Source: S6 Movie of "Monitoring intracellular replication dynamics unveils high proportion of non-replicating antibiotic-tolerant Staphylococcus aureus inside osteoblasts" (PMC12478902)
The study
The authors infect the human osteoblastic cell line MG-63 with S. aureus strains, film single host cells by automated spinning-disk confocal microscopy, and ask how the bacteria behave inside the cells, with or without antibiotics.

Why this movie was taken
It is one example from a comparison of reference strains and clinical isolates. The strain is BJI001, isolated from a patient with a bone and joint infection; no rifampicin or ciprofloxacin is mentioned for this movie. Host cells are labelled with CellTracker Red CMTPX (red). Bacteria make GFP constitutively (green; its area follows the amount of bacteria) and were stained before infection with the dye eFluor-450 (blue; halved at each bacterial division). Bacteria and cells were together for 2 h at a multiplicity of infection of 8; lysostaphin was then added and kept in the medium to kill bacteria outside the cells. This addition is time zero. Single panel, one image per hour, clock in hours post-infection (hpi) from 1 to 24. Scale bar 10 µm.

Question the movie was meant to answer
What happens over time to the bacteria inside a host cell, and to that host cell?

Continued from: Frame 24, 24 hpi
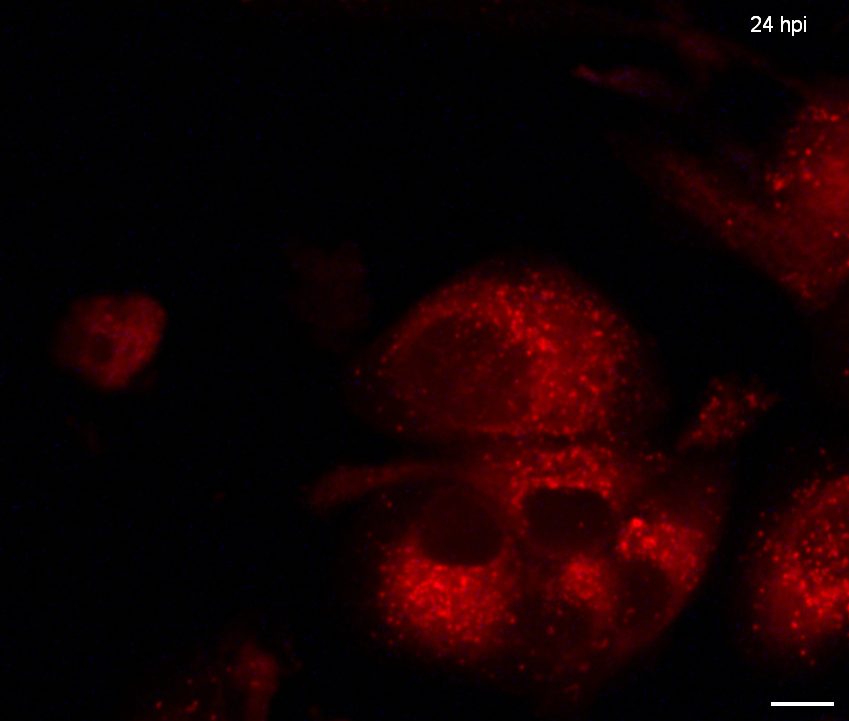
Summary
S. aureus can enter osteoblasts, where the host vacuole may kill, restrain or support it, while lysostaphin should kill bacteria outside. Here, one MG-63 cell holds two cocci beside its nucleus. From 1 to 9 hpi they stay a pair with strong eFluor-450, so they probably do not divide. Their GFP signal falls by about half by 3 hpi, stays flat to 6 hpi, and recovers from 7 hpi to exceed its starting level by 9 hpi, suggesting a reversible state such as acid or oxidant quenching rather than death of both. By 10 hpi they form a GFP-rich cluster with weaker dye, collared by CellTracker-rich granules, and by 11 hpi a dozen or more cocci lie in a probable swollen vacuole about 8 by 6 µm, with eFluor-450 diluted from view. At 12 hpi both markers are gone, and the shrunken void closes by 13 hpi. No cocci reappear through 24 hpi. The osteoblast contracts, respreads, and shifts its nucleus while retaining CellTracker, so it apparently survives. Neighbours without visible bacteria round up around 14-18 hpi, then respread as more numerous, smaller cells, so shape change alone does not indicate infection damage.

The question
The movie answers partly. For the bacteria, it shows persistence without visible multiplication (1-9 hpi), a short burst of growth (10-11 hpi), then disappearance (12 hpi) without visible regrowth through 24 hpi. GFP expansion with eFluor-450 loss makes the growth convincing. Their fate is less clear: lysis by the host, lysostaphin entry and expulsion all fit, and hidden or GFP-poor survivors cannot be excluded in what appears to be one optical section. A static body keeps its sharpness as they vanish, so a simple focal shift is unlikely. For the host, the answer is clearer: the cell remains intact and motile, with CellTracker and a nucleus at 14, 18 and 24 hpi, although no death marker was used. Other films of the study differ: a strain HG001 population grows until it fills much of its host, which is then lost from view, whereas a growing colony of isolate BJI019 also vanishes within an hour, but from a shrunken host. One cell cannot show how typical this outcome is of BJI001.

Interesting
1. GFP fades, plateaus and recovers before the cocci multiply. Vacuolar acidity or oxidants may have risen and then eased, releasing them from lag. Recovery is likely real; the cause is a guess. A ratiometric pH reporter in the bacteria, LysoTracker, an oxidant reporter and bafilomycin would test it.

2. A dozen or more cocci vanish within an hour as their probable vacuole shrinks, after host granules had ringed it, and the host contracts by 13 hpi. Endolysosomes may have delivered killing enzymes, or growth may have breached the vacuole or exposed cocci to lysostaphin; expulsion is also possible. Disappearance is well supported, mechanism unknown. Faster z-stacks with LAMP1 and galectin-3 reporters, labelled lysostaphin, and lysostaphin withdrawal or inactive enzyme would separate these.

3. Two neighbours beside the host round up, leave thin fibres, and are followed by four small cells with smaller nuclei by 23 hpi. Mitosis is the likeliest reading, with fair confidence; temporary stress detachment with immigration remains possible. H2B imaging with lineage tracking, a death dye and uninfected controls filmed under identical light would tell.

